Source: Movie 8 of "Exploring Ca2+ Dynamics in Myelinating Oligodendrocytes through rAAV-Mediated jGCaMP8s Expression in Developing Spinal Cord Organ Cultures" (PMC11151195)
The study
The authors build a viral vector that puts the calcium sensor jGCaMP8s under the myelin basic protein promoter, to image calcium in myelinating oligodendrocytes in dissociated cultures and in spinal cord slices cultured from embryonic day 12.5 mice.

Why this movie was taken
It belongs to a longitudinal series (Movies 7-9) filming the same field of one slice at 14, 16 and 21 days in vitro (DIV). By caption order this should be DIV16, but the file numbering leaves some doubt and it could be another day of the series. Slices were infected at DIV7 and perfused with extracellular solution at room temperature; no drug is mentioned for this series. Single greyscale panel, widefield fluorescence, 40x objective. The signal is jGCaMP8s, brighter when calcium rises, intended to be expressed in myelinating oligodendrocytes. 242 frames; frame interval not given for this movie (exposures in the study were generally 0.5-2 s). No clock or scale bar is printed.

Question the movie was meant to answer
What calcium activity, if any, is seen in the oligodendrocytes and their processes at this stage of culture, and where?

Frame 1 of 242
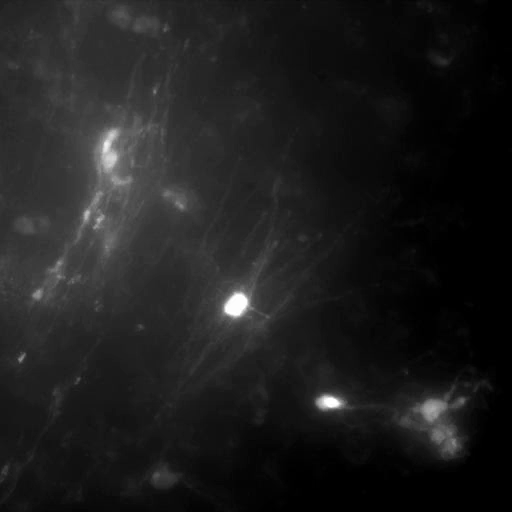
Oligodendrocytes in this cultured spinal cord slice wrap axons, each cell body sending thin processes to several sheaths that run along the fibres. In other work, their calcium rises through membrane channels, transmitter receptors or release from internal stores, and in developing sheaths it can influence whether a sheath grows or retracts. jGCaMP8s, driven by the myelin basic protein promoter, lets the experiment ask whether such signals arise here without an added drug, and whether they involve the soma or stay local to processes.

The central cell looks like a myelinating oligodendrocyte: its compact soma gives off a short process toward long, nearly parallel, faint lines, probably sheaths following aligned axons. A second group has an elongated bright body and beaded, swollen processes running the same way, which could be uneven sheaths, cytoplasmic pockets or stressed processes. Another bright cell extends a thin process toward a cluster of rounded bodies whose identity is uncertain.

The somata far outshine the processes, but one frame cannot separate high calcium from more sensor or a thicker cytoplasm. The central soma appears saturated, so further rises there could be hidden. This is the baseline; no calcium event can be claimed yet.

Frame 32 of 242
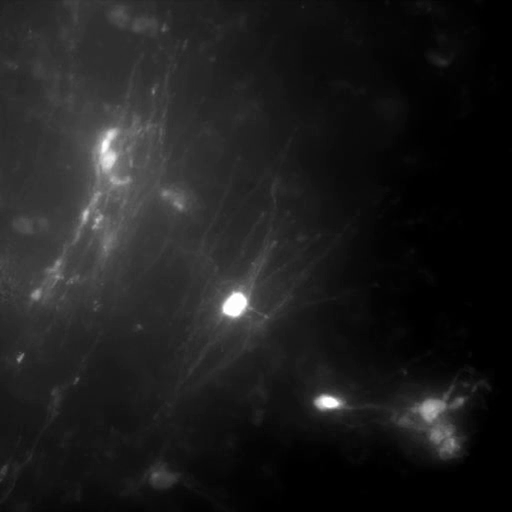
The in-focus oligodendrocytes show no abrupt calcium event in any process or sheath through this interval. The beaded processes of the elongated cell keep the same swellings in the same places and at nearly the same brightness. No swelling flares and no wave travels along a fibre, so the beads look like standing pockets of cytoplasm or sensor rather than calcium events caught in the first frame.

The slice is not silent, though. The elongated soma brightens steadily by about a tenth, and the largest body in the cluster does much the same, which could be a slow calcium rise. A blurred cell outside the focal plane, beyond the far ends of the central cell's sheaths, flashes once around frame 27: it rises within about three frames and fades within about five. That brief rise and fall is what a calcium transient looks like, but the cell's type cannot be told from a blur.

The central cell's thin process toward the beaded group can be followed a little farther as the tissue shifts slightly sideways, which supports its reading as an oligodendrocyte serving several parallel sheaths. Its saturated soma could still hide increases.

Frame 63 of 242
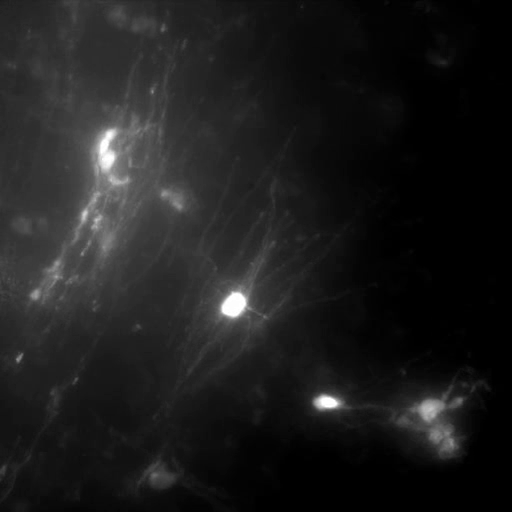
One short beaded process in the elongated cell's group raises its signal locally, probably calcium. It lies just beyond the swollen beads, brightens over a few frames around frame 55 and stays bright to the end, while the larger neighbouring swellings change only slowly. A rise confined to one branch would fit calcium entry or store release in a small cytoplasmic compartment, with no wave seen reaching the soma. Small fixed spots elsewhere in the slice stay equally sharp, so a change of focus is a weaker explanation.

The elongated soma keeps brightening smoothly, by more than a tenth over the interval, and the light around it grows too. This is a ramp rather than a transient, and its beaded processes follow it gently, as if the whole cell were slowly loading calcium.

The blurred cell beyond the central cell's sheaths now flashes repeatedly, near frames 39 and 55, each time rising in a few frames and fading over about ten. The spacing of 12 to 16 frames since its first flash suggests a rhythm. The other cells in focus do not flash with it.

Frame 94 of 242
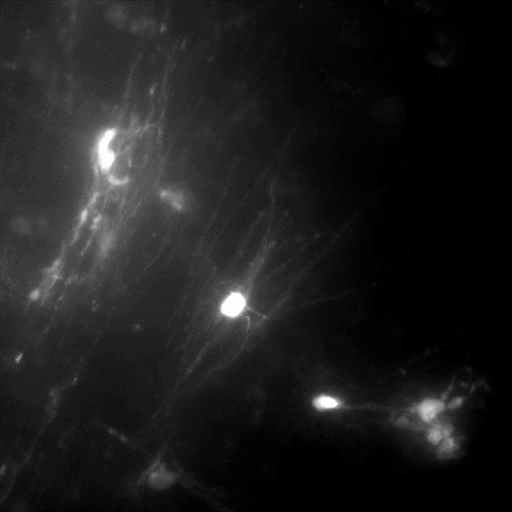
Calcium is probably rising locally in a few oligodendrocyte processes without engaging a whole cell. The clearest candidate is a short curved process just below the central soma. It is faint for most of the interval, then brightens by about 40% near the cell body between frames 88 and 93, while the adjacent sheath-like lines barely change. That abrupt, selective change suits calcium entry or store release in a thin compartment. A second segment, a beaded process aligned with the dim rounded cell at the lower edge, brightens in two steps near frames 71 and 80 and stays visible, while that cell's soma changes little. Fixed structures keep their sharpness, so focus drift explains these steps poorly.

The elongated soma continues its slow brightening and its two lobes merge as parts of it clip, so a slow calcium rise remains possible. The earlier branch beside the beads keeps its brightness but stands out less as its surroundings brighten.

The blurred cell beyond the central cell's sheaths flashes again near frames 69 and 88. None of the local steps in the oligodendrocytes coincides with a wave from it, and the central soma's saturation could hide its involvement.

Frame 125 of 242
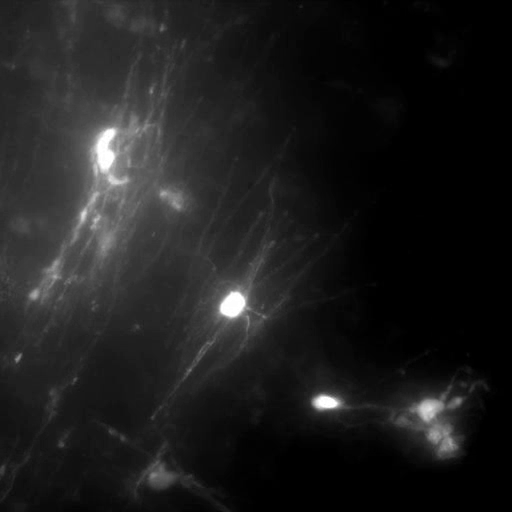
The central oligodendrocyte now gives the strongest sign so far of a calcium rise confined to one sheath. A faint, probable sheath on the side facing the lower cell brightens first in its middle stretch, around frame 102, and the signal then spreads both toward the soma and out to a distinct far end within about ten frames. It stays bright, while the parallel lines on the opposite side change little. Its paired bright edges suggest cytoplasmic channels flanking compact myelin, or two processes side by side. Onset in the middle followed by spread both ways suggests local calcium entry or store release travelling through the sheath's cytoplasm; in other work local calcium signals in young sheaths help shape them (PMC10767123). The saturated soma cannot show whether it takes part.

A tilted sheath coming into focus is less likely, because light is gained across a wide band around the sheath and fixed spots stay equally sharp. The curved process beneath the central soma dims partway after its first rise and begins to brighten again near the end, so its signal is fluctuating. The lower cell's soma and processes brighten slowly, and a small spot near it switches on at about frame 96.

The blurred cell keeps its rhythm, flashing near frames 101 and 116, and a blurred body beside the lower cell gives a weaker flash near frame 97. The beaded group is largely steady.

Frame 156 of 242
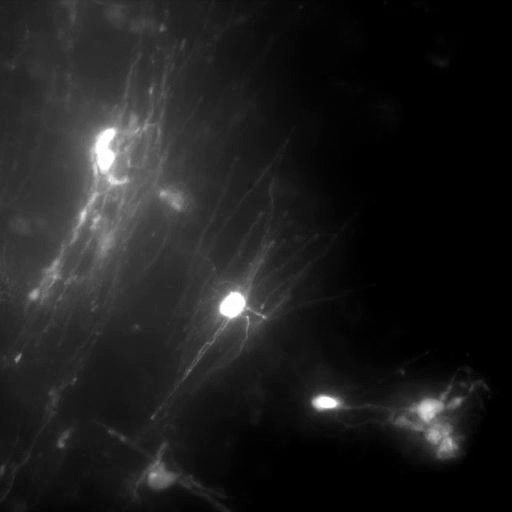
The central oligodendrocyte's curved process beneath the soma gives the main event here, and it behaves like a calcium signal: it brightens strongly near the cell body between frames 125 and 143, the next stretch outward follows at about frame 133, and both then dim partway. A small spot beside the soma's short side process switches on within a few frames at the very start and stays on. The short process itself and its far end brighten more slowly. These rises are staggered within one cell, so its branches appear to act as separate compartments.

The cytoplasmic bridge that feeds the sheath facing the lower cell also lights up. It brightens weakly near frame 144 and then abruptly at about frame 155, making a continuous path from soma to sheath. This supports the sheath belonging to this cell. In the previous interval the sheath's middle brightened well before this link did, so the signal probably arose in the sheath rather than coming down from the soma.

The spot near the lower cell dims, then recovers to a higher level, which a fixed cytoplasmic pocket would not do. The lower cell's soma and processes continue to brighten. Several blurred bodies now flash: the first cell near frames 129 and 143, one beside the lower cell near 128 and 151, and two others, well apart, nearly together at about 140 and again at 153. Paired flashes at a distance suggest shared input. The beaded group stays steady, and clipping still hides the central soma.

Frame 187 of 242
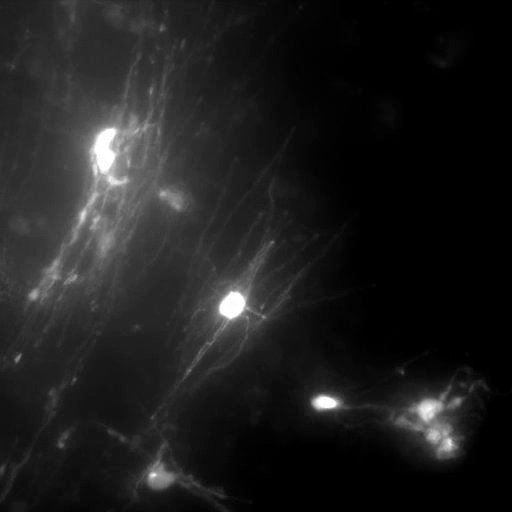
The central oligodendrocyte now shows local signals that both rise and fall. On the side away from the lower cell, the bright end of a short sheath beyond the side process flashes, up at about frame 163 and down again by about 172. A longer stretch beside it brightens from about frame 180, and the tip of a neighbouring thicker bundle brightens sharply at about 182. Meanwhile the curved process beneath the soma loses its long rise near the cell body, between about frames 174 and 182. A rise that ends while neighbouring branches are starting suits calcium handled branch by branch, and the unchanged sharpness of fixed spots argues against a moving focal plane.

The lower cell's whole soma brightens by about a third, with a step near frame 165 that its outward processes share, and the light around the cell grows as well. This looks like a rise in the whole cell. In the elongated cell's group, a short beaded segment brightens abruptly at about frame 173 and neither neighbour follows. One rounded body in the cluster brightens near frame 163 and partly falls back.

The blurred cells go on flashing. The first flashes near frame 163 and then weakens, while the two that fired together earlier do so again near 164 and 178. The elongated soma looks slightly fuller, but clipping hides any true rise.

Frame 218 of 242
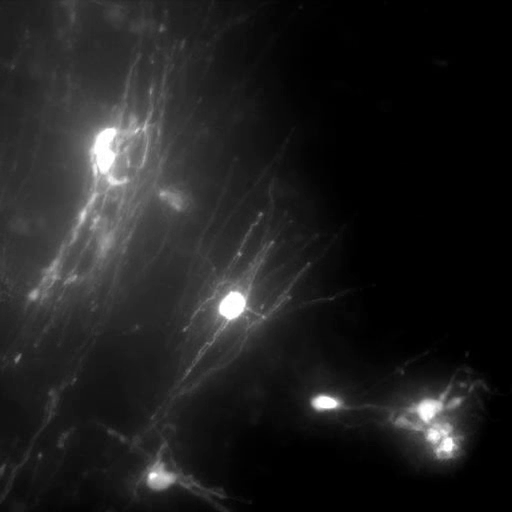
The central oligodendrocyte now gives its best evidence for calcium rising in individual processes. On the side away from the lower cell, one strand starts at a single spot near frame 189; the stretch beyond it lights up at about 194 and its far tip keeps brightening after about 200, so the signal travels outward along one probable sheath. The short loop across the soma and a neighbouring sheath brighten over much the same frames, the sheath out to a sharp end by about 200. Last, a thin, nearly separate side branch lights up at about frame 211. All stay bright to the end, while several parallel lines change little. Staggered onsets in branches of one cell suit calcium entry or store release within separate cytoplasmic compartments.

The rounded cluster gives the largest change in the field. Nearly all its bodies brighten together from about frame 187 to 210, and a glow spreads around them, so it emits more light and is not simply better focused. A shared calcium rise fits, though injured cells losing calcium control would look the same. The soma joined to it is clipped and cannot be judged.

The lower cell's soma brightens further, and a strand beside the elongated soma rises from about frame 195. The spot near the lower cell falls back by the end, so it was a long but reversible signal. One of the blurred cells beyond the sheaths flashes strongly near frame 195, together with a fainter body nearer the cluster. No wave links the cells.

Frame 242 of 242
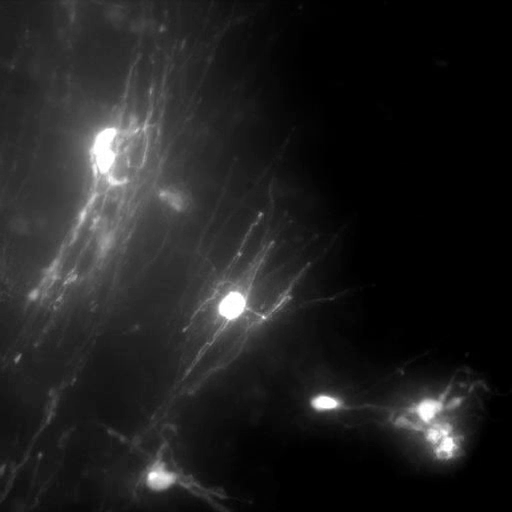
The central oligodendrocyte ends the movie with a probable calcium rise where its short side process meets a sheath. The outer part of that sheath brightens first, near frame 222. The junction then brightens sharply between about frames 229 and 238, the stalk to the soma becomes clearer, and the stretch between junction and sheath end fills in at nearly the same time. Calcium entry or store release at the branch point, spreading into the sheath's cytoplasm, would give this, with the outer part perhaps primed separately. Most neighbouring sheaths stay nearly steady, though the far part of the curved process beneath the soma also brightens. The clipped soma could hide involvement.

Elsewhere the lower cell's soma continues to rise by about a tenth and begins to clip, a beaded segment in the elongated cell's group brightens for a second time, and the cluster holds its high level. The blurred cell that flashed most strongly in the last interval fires again near frame 229.

Over the whole movie, single processes of the central cell brighten abruptly, one after another, most of them for a long time, and a few rise and fall. Some unsaturated somata brighten slowly, and the clearest repeated brief transients come from blurred cells outside the plane. Focus does not explain this pattern, because fixed structures stay equally sharp and total light increases. A calcium signal is therefore the best reading, though a single sensor with no reference dye cannot prove it.

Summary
Oligodendrocytes in this slice connect each soma through thin processes to probable sheaths along parallel axons, and single processes change signal without engaging the rest of the cell. On the central cell a curved process brightened near frame 91 and again, more strongly, from 125 to 143. The sheath toward the lower cell switched on from its middle at about 102 to 112, and its link to the soma at 155. Opposite-side branches followed from 180 to 211, and the short process's junction with another sheath at 229 to 238. Most rises lasted to the end. A few reversed: the curved process fell by about 182, one sheath end flashed from about 163 to 172, and a spot near the lower cell came on at 96 and faded after about 208.

Slower rises ran alongside. The elongated soma brightened from the start, the lower soma mostly after frame 100, and the cluster mainly between frames 187 and 210. Blurred cells outside the focal plane flashed repeatedly, the first about every 12 to 19 frames between frames 27 and 163. Fixed spots kept their width and light increased across whole areas around the brightening cells, so a moving focal plane is not the main cause. Without a frame interval, durations in seconds are unknown.

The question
The movie shows activity of three kinds. First, local, step-like rises in single processes and sheaths, best seen in the central cell, staggered in time and often spreading along one sheath in about ten frames. Second, slow brightening of whole cells, clearest in the lower soma and the cluster. Third, brief rises and falls repeated in blurred cells whose type is unknown. No wave crosses between the cells in focus. With no drug mentioned for this series, the activity appears spontaneous, though illumination may contribute. Local signals confined to processes fit other work: cultured oligodendrocytes produce spontaneous local transients in processes but not somata (PMC7438061), and young sheaths signal individually in vivo (PMC10767123). Calcium is the best reading, but the saturated central soma and the lack of a reference dye prevent proof, and one movie cannot show dependence on culture age.

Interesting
1. In the central cell, a signal can begin away from the soma: the middle of one sheath lights up about 50 frames before its link to the soma, and a strand starts at one spot (frame 189) and spreads to a sharp tip. The sharp ends may be sheath ends with cytoplasm-rich loops. Confidence is moderate. Faster confocal imaging with a calcium-insensitive reference, then staining for MBP and Caspr, would test this.

2. The slow rises and long-lasting steps may be calcium loading from illumination or stress rather than normal signalling. Forced calcium entry can break down mature myelin (PMC10767123), and the cluster's rounded bodies might be injured cells. Confidence is low. Lower light doses, external calcium removal and a cell-death marker would separate these.

3. Two blurred bodies far apart flash almost together about six times between frames 139 and 207, while a third beside the lower cell keeps a slower rhythm. They could be cells driven by network bursts, which occur in embryonic spinal cord slice cultures (PMC7198714), but the sensor was meant for oligodendrocytes. Confidence is moderate for shared timing and low for identity. Refocusing on them, staining for neuronal and oligodendrocyte markers, and adding TTX would tell.

